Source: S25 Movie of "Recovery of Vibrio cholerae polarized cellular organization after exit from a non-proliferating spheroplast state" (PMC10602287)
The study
The authors use L-arabinose to turn rod-shaped V. cholerae into non-proliferating spherical cells (spheroplasts), wash the L-arabinose out, and film the cells to study their shape, cell-wall machinery and chromosomes.

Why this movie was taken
It follows two sites on the primary chromosome, Chr1, in strain EGV324 (N16961 derivative, wild-type for matP); another movie shows the matP deletion. Green is YGFP-ParB(pMT1) bound to a parS site next to the replication origin, oriC1; red is LacI-RFPT bound to a lacO array next to the replication terminus region, ter1. Cells are on an M9 minimal medium agarose pad at 30°C without L-arabinose. The panels are unlabelled but appear to be, left to right, bright-field, green, red, and green-red merge. Bright-field is reconstructed from a focal stack; fluorescence is a single focal plane. One frame every 5 min, 112 frames (about 9 h); no clock or scale bar is visible in the frames supplied.

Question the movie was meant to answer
How many oriC1 and ter1 foci are there, where are they in the cell, and how do their number and position change over time after L-arabinose removal?

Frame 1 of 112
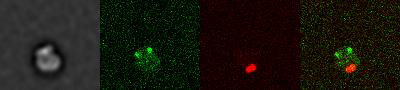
The cell is a *Vibrio cholerae* spheroplast that has lost its rod shape, and with it the long axis along which it normally arranges its chromosomes. In growing rods, other work shows that the Chr1 origin is held at the old pole through ParAB1 and HubP. Replication then sends one sister origin to the opposite pole, while ter1, organised by MatP, moves from the new pole to mid-cell and separates late, near division [PMC9140986, PMC4177673]. YGFP-ParB(pMT1) and LacI-RFPT only mark these loci. The movie asks how much of this order survives without a rod, and how it develops once L-arabinose is gone. The sphere may not be free of polarity: in a companion recording, HubP-sfGFP stays in one patch on one side of such a cell.

At the start the cell is round but not smooth, with a denser-looking lobe on one side, perhaps an envelope bulge or uneven cytoplasm. Two clear oriC1 foci sit apart near that lobe, above a faint haze of unbound YGFP-ParB, and one strong ter1 focus lies near the opposite edge. Chr1 therefore still has its origins and terminus at opposite sides, as it would if an old pole persisted. Two origins with one terminus suggests that replication has begun and the sister origins have separated, while ter1 is either unreplicated or still paired. The single focal plane could hide further foci, and one frame cannot show whether replication is running or stalled.

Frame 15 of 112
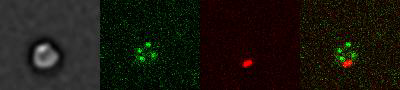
Chr1 has probably kept replicating and its sister origins have kept separating, although the cell has not clearly enlarged or divided. Over about 70 minutes the visible oriC1 foci go from two to three and then four, now scattered through the cell, with one close to ter1, so the early origin-terminus opposition is weakening. The count is not a clean series: only one focus shows at about 25 minutes, so origins drift out of the focal plane, and some of the rise may be foci returning to it. The ParB haze also fades, perhaps because more parS copies bind the protein, though bleaching would look similar.

ter1 resolves into two neighbouring foci at about 60 minutes, then appears as one elongated focus again. This favours replicated but still paired termini, as expected if MatP keeps sisters together. Four origins with at least two termini would mean a new replication round began without division. The lobe has partly merged into a rounder outline.

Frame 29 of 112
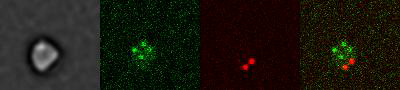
Sister ter1 loci now separate more clearly, which strengthens the case that Chr1 replication has reached the terminus. ter1 stays a single, sometimes elongated, focus until about 130 minutes, then appears as two distinct foci at 140 minutes, still neighbours at the same side of the cell. That fits cohesion loosening, with MatP perhaps still keeping the sisters close. They came back together after an earlier split, so this separation may not be permanent.

The oriC1 count holds at three to four, so no new round of initiation is evident. One origin sits beside ter1 from about 110 to 130 minutes, but by 140 minutes the visible origins lie away from both termini. I previously called the origin-terminus opposition weakening; it now looks fluctuating but not lost.

The envelope grows slightly and becomes angular, with tapered corners, probably because wall synthesis has resumed unevenly. No division constriction is visible.

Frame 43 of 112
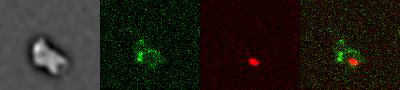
The spheroplast has switched from slight swelling to directed outgrowth, and it is growing around a pocket of its own envelope. The flat side between two tapered corners indents from about 150 to 155 minutes, the corners lengthen into arms, and by 210 minutes the cell is elongated with a forked end. A dim disc with a faint outer rim fills the fork. In companion recordings with labelled periplasm, the same notch at the same stage holds a swollen periplasm, with the outer membrane stretched across it. That is probably what the arms are enclosing here, although the periplasm is not labelled. Wall synthesis is probably concentrated at the arms, perhaps through MreB, which is also unlabelled. A shallow waist appears at 200 to 210 minutes, possibly just the base of the outgrowth.

Sister ter1 loci lie side by side along the pocket-facing edge until about 195 minutes, then appear as one focus near the root of the arms. Their separation was therefore transient, consistent with continued MatP-linked pairing. oriC1 foci number about three to five, with no sustained increase. By 200 minutes the clearest lie in the original body, away from the pocket, leaving mostly diffuse ParB signal in the outgrowth, although some origins may be out of focus.

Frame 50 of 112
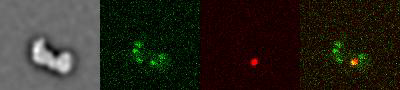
The spheroplast loses the fork at its growing end. From about 220 to 235 minutes the dark pocket between the arms disappears and leaves one broad, blunt lobe. The arms have probably closed around or over the pocket, engulfing the swollen periplasm: companion cells with labelled periplasm take up the same kind of pocket at a similar stage. Cytoplasm spreading into the cleft and pushing the pocket aside would look much the same, since nothing here labels the periplasm or the membranes.

The waist between body and lobe sharpens, mainly along one side, from about 230 to 245 minutes. This makes early constriction more plausible, although swelling of the lobe alone could produce a neck, and no division protein is labelled.

Sister ter1 loci split into adjacent foci at 230 to 235 minutes, then appear as one focus at the waist by 245 minutes. In rods, MatP holds sister termini at mid-cell until late division, and this arrangement resembles that. Several oriC1 foci remain in the body, while by 245 minutes one overlaps ter1 and weaker signal lies in the lobe. Origins may therefore be reaching both sides, but their total has not clearly risen.

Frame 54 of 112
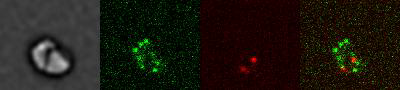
The spheroplast is probably dividing, by a constriction that cuts in mostly from one side. The notch deepens from 245 to 250 minutes, then the two halves swing together by 255 minutes, as if hinged on the uncut side. By 265 minutes a narrow gap runs almost to that hinge. A fold pressed shut could look similar, and complete separation is not established.

Sister ter1 loci now segregate to the two halves. The waist focus becomes an adjacent pair with a fainter signal at 250 minutes, then several weak foci, possibly extra copies. By 260 minutes two clear foci flank the cleft, one per half, and still do at 265 minutes. This fits late release of MatP-paired termini at a division site.

About six to eight oriC1 foci become visible, with more in the original body and two or three in the lobe, mostly around the outer edges. Outward origins and division-facing termini resemble the rod arrangement. The higher count suggests further initiation, although folding may have brought hidden foci into focus.

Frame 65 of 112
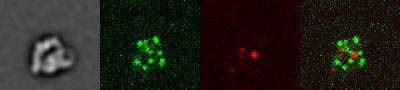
The body and the lobe remain divided by the cleft while each grows, so the constriction has probably become a cell division, with the daughters still pressed together. The dark gap persists through 320 minutes, its brightest bridge only about a quarter as bright as the cells. The original body narrows and lengthens into a bent arch: a limb alongside the cleft, and another end that curls over the lobe. Part of it is now rod-like in width. The lobe stays broader and draws out a pointed tip by about 285 minutes. A thin connection or an unfinished septum cannot be excluded.

Beside that tip, a dim round disc with a faint rim is visible from about 270 to 275 minutes. Companion cells with labelled periplasm push out a similar ball after engulfing their pocket, so this is probably swollen periplasm being expelled.

ter1 is repeatedly visible as three foci from 275 minutes, so at least one terminus region has probably replicated again. Two stay close to the cleft; a weaker one reaches the limb's tip by 310 minutes.

About nine or ten oriC1 foci are visible by 320 minutes, mostly around the periphery of both parts. This strengthens the case for further initiation, while the origin-outside, terminus-inside order holds only partly.

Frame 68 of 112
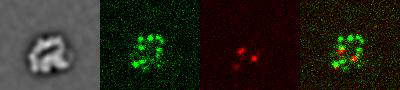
At least four copies of ter1 are now present, so Chr1 has gone on completing replication after the cleft formed. The ter1 signal in the arched body elongates at 325 minutes and resolves into two neighbouring foci at 330 minutes, alongside one in the lobe and one near the tip of the arch's limb. The pair is a single focus again by 335 minutes, repeating the earlier split-and-rejoin behaviour and fitting MatP-linked sisters, although movement in depth could also merge them.

oriC1 stays at about eight to eleven visible foci, with no clear new initiation. A row of origins lines the outer edge of the arch and others occupy the limb and the lobe, while the termini of the arch lie on its inner side. This partly restores origin-outside, terminus-inside order, except at the limb tip, where ter1 lies beside an origin.

The lobe's lower edge indents, and a second notch appears in the arch's outer side near the ter1 pair. Either may be uneven wall growth, and the second could be the start of a constriction. The cleft between arch and lobe persists, as does the probable periplasmic disc beside the lobe.

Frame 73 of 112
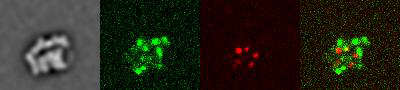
Sister ter1 loci are separating in both parts of the recovering spheroplast. The lobe's ter1 signal stretches at 340 minutes and splits at 345, and its two products stay apart through 360. The pair in the arched body reopens at 340 and remains two close neighbours for 20 minutes, longer than its earlier brief split. With the weak focus in the limb, at least five ter1 copies are visible. MatP-linked pairing has probably loosened at both sites.

The arch's pair lies just inside the notch in its outer wall, which persists as the arch bows outward. Termini beside a narrowing site are what a rod shows before division, but the arch is still continuous there.

oriC1 still shows roughly eight to twelve foci, with no convincing new initiation. The arch's far end lengthens and an origin travels outward with it, while two origins occupy the limb's tip. There, ter1 overlaps an origin until about 345 minutes, then lies inward of it, so this limb now follows origin-outside, terminus-inside order. Beside the arch's ter1 pair, however, one origin keeps close to a terminus, so the order remains local and incomplete.

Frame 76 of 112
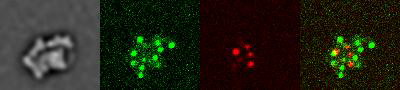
The arched body is probably starting to divide. At the notch in its outer wall it narrows into a thin junction, whose brightness falls from about three-quarters of the cell's own at 360 minutes to a half at 370 and a quarter at 375. One ter1 focus of the arch's pair lies at this junction and its sister lies a short way back, on the side that carries the bent corner and limb. Termini held at the constriction until late are what MatP does in rods. A kink in the arch could also look thin, but would not by itself bring ter1 there.

Visible oriC1 foci rise from about nine or ten to eleven or twelve by 370 minutes. The elongated signal along the lobe gives way to separate foci, and the large focus in the arch's far part gains a close neighbour. Sister origins are probably separating, but the rise is small and movement through the focal plane could explain it.

The lobe's two termini stay distinct while the limb's copy fades, so about five remain detectable. Origins sit near the arch's far end and the limb tip, and on the outer side of the arch near the junction, so outward origin placement is kept on both sides of the new constriction.

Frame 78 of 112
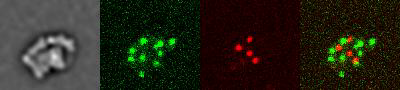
The arch has probably divided in two. At 380 minutes the brightness across its junction drops almost to background, about 5% of the cells' own, leaving a gap between the part with the bent corner and limb and the outer part. The arch's ter1 pair appears as one elongated focus beside this gap at 380, then as two well-spaced foci at 385, one on each side. Termini that part as the constriction closes, one to each daughter, match late release at a division site in rods. No septum or membrane is labelled, so completed scission is inferred.

By 385 minutes the two new ends are pushed back together and the gap is less deep, probably because growth within the crowded outline makes the daughters jostle. The outer part now looks like a rod with its terminus at the new end and an origin at the far end.

Visible oriC1 foci fall back to about ten, so the small earlier rise is not sustained. Some origins have probably left the focal plane or moved close together.

Four clear ter1 foci are visible, two from the arch and two in the lobe, with origins mostly outside them. One in the lobe still overlaps an origin.

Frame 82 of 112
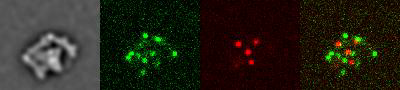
The outer daughter of the arch now handles Chr1 much as a newborn rod would. Its ter1 focus sits at the new end, beside the former junction, from 390 to 400 minutes, then lies further in along the rod by 405, as an origin comes to overlap it. Another origin stays at the opposite tip and moves with that tip as it curves around the dark pocket next to the lobe. In rods, other work places ter1 at the new pole after division before it moves to mid-cell [PMC4177673]. HubP-ParAB1 could hold the tip origin, but neither protein is labelled here.

The two daughters' ends stay pressed together, so the arch looks continuous again in outline. Contact or overlap is more likely than rejoining.

Visible oriC1 foci fluctuate around nine to eleven. A brief pair in the limb at 390 minutes is a single focus again by 395, so it is not evidence of initiation. Origins near the bent corner and the rod ends stay bright, while interior ones are fainter and shift between frames, probably because they are less tethered or out of focus. Four ter1 foci persist; a weaker fifth near the limb's base at 400 minutes is fainter at 405, so four is a minimum.

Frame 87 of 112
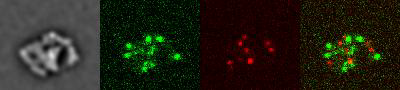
The outer rod now carries its terminus along its length and separates the copies. Its ter1 focus lies well in from the new end by 415 minutes, stretches by 420 and resolves into two foci by 430, between an origin near the new end and another at the far tip. That is the layout of a replicated chromosome in a rod, origins outside and termini near the middle, and it completes a sequence that began with ter1 at the new end.

The two daughters of the arch separate again at their shared junction: from about 420 minutes the corner-bearing part ends in a rounded tip, with a dark gap before the outer rod. This supports division there rather than a temporary kink.

Termini near this junction also split, at 425 minutes, and a weak copy in the limb becomes steadily visible, so about seven or eight are detectable. The fading of individual foci suggests that some of this gain is movement into focus, but the two splits probably reflect loosening MatP-linked pairing.

oriC1 stays near nine to thirteen foci, with no clear initiation. The paired origins at the bent corner separate by 415 minutes and remain distinct, perhaps drawn apart by ParAB1. The limb narrows and lengthens.

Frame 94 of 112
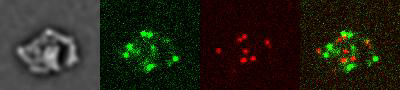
The limb has probably divided next. From about 435 to 440 minutes its end becomes a short bar distinct from the rest, and the ter1 copy near that junction becomes two by 440: a weak one stays at the bar's near end, while the other travels back and lies in the bent corner by 450. Terminus copies parting on either side of a newly visible break repeat the pattern of the arch's division, although no septum is labelled and overlap of bent rods could hide a connection.

The terminus in the corner lies outside both origins there by 465 minutes, reversing the origin-outside order locally. As that corner advances only slightly, the locus has moved within the cell rather than simply being carried by growth.

In the lobe, the bright terminus just inward of the lower origins gains a close neighbour by 445 to 450 minutes and the two remain distinct through 465, so pairing has probably loosened there too. The outer rod's pair is mostly a single focus from 455 minutes. About seven termini stay visible.

oriC1 holds at about ten to twelve foci, with no sign of initiation. The origins near the corner touch at times, and those at the upper apex draw together by 465, while the outer rod's tip origin stays put.

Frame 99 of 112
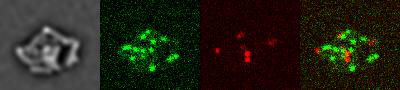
The recovering cells have probably begun another round of Chr1 initiation, or at least separated origins that were already duplicated. The clearest sign is at the far tip of the outer rod: the long-stable single oriC1 focus becomes elongated or double by 485 minutes and the two parts remain neighbours at 490. Elsewhere, visible origins rise from about nine to eleven to roughly thirteen or more, as smaller, weaker foci appear in the interior and along the outer rod. Smaller foci would fit ParB shared among more parS copies, although some may have moved into focus. Because similar rises have reversed, the tip split is stronger evidence than the total.

ter1 does not increase with it. The pair near the upper apex merges and the outer rod's signal stays weak, leaving about six detectable, while the two bright termini in the lobe rearrange but remain close. More origins than termini fits ongoing replication.

No new break is evident. The outer rod bends more sharply where its weak ter1 signal lies, and the dark pocket still fills the space between it and the lobe. Several new origin foci lie among the central termini, and the corner terminus still lies outermost, so origin-outside order is incomplete.

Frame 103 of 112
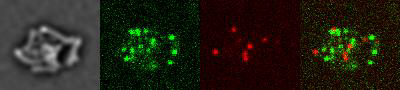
The daughter of the arch that carries the bent corner now slides free of its sister. From about 500 minutes its end appears as a small corner beside the upper apex and then lengthens past it, so the two ends that met at the former junction grow in different directions. This is hard to explain as a new outgrowth of one cell and supports the division inferred at 380 minutes. An origin and a terminus lie together near this end.

The extra oriC1 copies persist. At the outer rod's far tip the sister origins are well apart by 510 minutes, which strengthens the case that they were newly duplicated, and the total holds at about thirteen to sixteen instead of falling back. An origin also moves along the outer rod to its bend by 505 minutes and passes beyond the weak ter1 focus there by 510. ParAB1 could move it, but is not labelled.

ter1 gains a distinct focus above the central pair from 500 minutes, giving about seven, through sister separation or movement into focus. The terminus in the bent corner remains outermost. The origin in the lobe's lower part blurs at 510, probably leaving the focal plane.

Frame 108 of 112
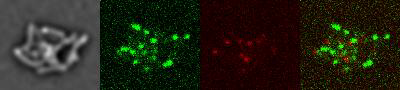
The mass is opening into narrow, rod-shaped cells or arms. The corner-bearing daughter's end stands clear as an upright rod through 535 minutes, with origins near its tip, while the terminus there fades at 515 to 520 and is next seen further inward, restoring origin-outside order locally.

The outer rod probably breaks at its bend. A prong appears there by 530 minutes, and by 535 the stretch from the apex ends freely short of it, while an arm leading from the lobe reaches the same place. Crossing or overlapping rods make this junction hard to read, but the two oriC1 foci now visible there sit at two different tips and need not be sisters in one cell. A faint terminus lies near the break, too weak to assign.

The lobe's lower corner and the outer rod's far end converge, closing the mouth of the dark pocket, and their origins lie side by side by 535.

oriC1 holds at about fifteen to eighteen foci against five to eight termini, consistent with continuing replication, though ter1 signals flicker. An origin reaches the bent corner's terminus at 520 to 530 but is not clearly retained there.

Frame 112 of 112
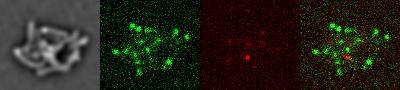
The spheroplast ends the movie as a cluster of narrow rods and arms, several of which look separate. Dark gaps lie between the upright rod and the one at the apex, and between the bent corner's cell and the centre. The rods are about a quarter as wide as the starting sphere, and the cluster covers about three times its area, so rod shape and growth have resumed. The centre is too crowded to tell which rods are still joined. Roughly thirteen to seventeen oriC1 foci and six or more ter1 foci are visible, against two and one at the start.

In the bent corner, the terminus shifts inward between 535 and 545 minutes, then fades, while an origin occupies the corner by 545 to 555. This restores origin-outside order there, so the reversal was not stable; ParAB1 drawing the origin to a pole is one possible cause. Origins also sit near the tips of the upright rod, both upper prongs and the lower bar, as polar placement would give.

The central ter1 signal compacts into one bright focus, fitting paired sisters or overlap in depth, while the others are faint. The dark pocket remains enclosed among the rods.

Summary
After L-arabinose removal, this *V. cholerae* spheroplast resumes growth and Chr1 replication and becomes a cluster of narrow rods, with several probable divisions. In rods, other work shows that ParAB1-HubP places origins toward the poles, while MatP holds sister termini near mid-cell until late division. The round cell starts with two oriC1 foci opposite one ter1 focus. Origins rise to three or four by 70-140 minutes, and ter1 repeatedly splits and rejoins. From about 150 minutes two arms grow around a dark pocket, which disappears between them by 235 minutes; a dim disc appears beside the cell from 270 minutes. Companion cells with labelled periplasm show the same sequence, so this is probably engulfment and later expulsion of a swollen periplasm. A waist forms with ter1 at it at 245 minutes, and a cleft then separates body from lobe. The body becomes an arch that narrows and parts at 375-385 minutes with ter1 going to each side, and its limb probably divides at 435-440 minutes. After 485 minutes origins increase again, and the daughters slide apart as rods about a quarter as wide as the sphere. Scission is inferred from gaps, since no septum is labelled, and some central rods may remain joined.

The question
This movie answers the question largely. Visible oriC1 foci rise from two (frame 1) to about twelve (frame 76) and thirteen to seventeen (frame 112). ter1 rises from one to about five (frame 76) and seven or eight (frames 87-94), with about six at the end, mostly faint. Origins and terminus start at opposite sides; a terminus sits at the waist in frame 50 and at the arch's constriction in frames 76-78. In the outer daughter, ter1 lies at the new end (390-400 minutes), moves inward (405-415) and splits between two origins (430), much as in a rod. Later, origins mostly lie near rod ends, with termini more interior, but frame 94 shows a terminus outermost in one corner. Exact counts, and the timing of initiation, are uncertain because foci leave the single plane. In the companion *matP*-deleted cell, ter1 resolves early into two foci that mostly stay apart, while here they mostly touch or merge until about 225 minutes. This fits MatP pairing, but is one cell of each.

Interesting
1. Origin-terminus order is present in the sphere at the start. A companion recording shows HubP kept in one patch on such a sphere, so an old pole may survive and anchor origins. Moderate confidence in the pattern, low in the mechanism. Test: image HubP with oriC1 in the same cell, then repeat without HubP or ParA1.

2. ter1 copies lie on either side of successive probable divisions (260-265, 380-385, 435-440 minutes), so division may be coupled to terminus position even in irregular cells. Moderate confidence in the second, where the junction's brightness falls to about 5% of the cell's; low in the first, which could be a fold. Test: label FtsZ and membrane with ter1, and bleach a cytoplasmic protein to see whether parts remain connected.

3. Sister termini split and rejoin repeatedly (60-70, 140-200, 230-245, 330-335 minutes), and a terminus occupies an outer corner at 465 minutes but leaves by 545. MatP-linked pairing may be reversible. Moderate confidence in the movements, low in the cause, because depth overlap can mimic rejoining. Test: track ter1 in z-stacks with labelled MatP, alongside *matP*-deleted cells.

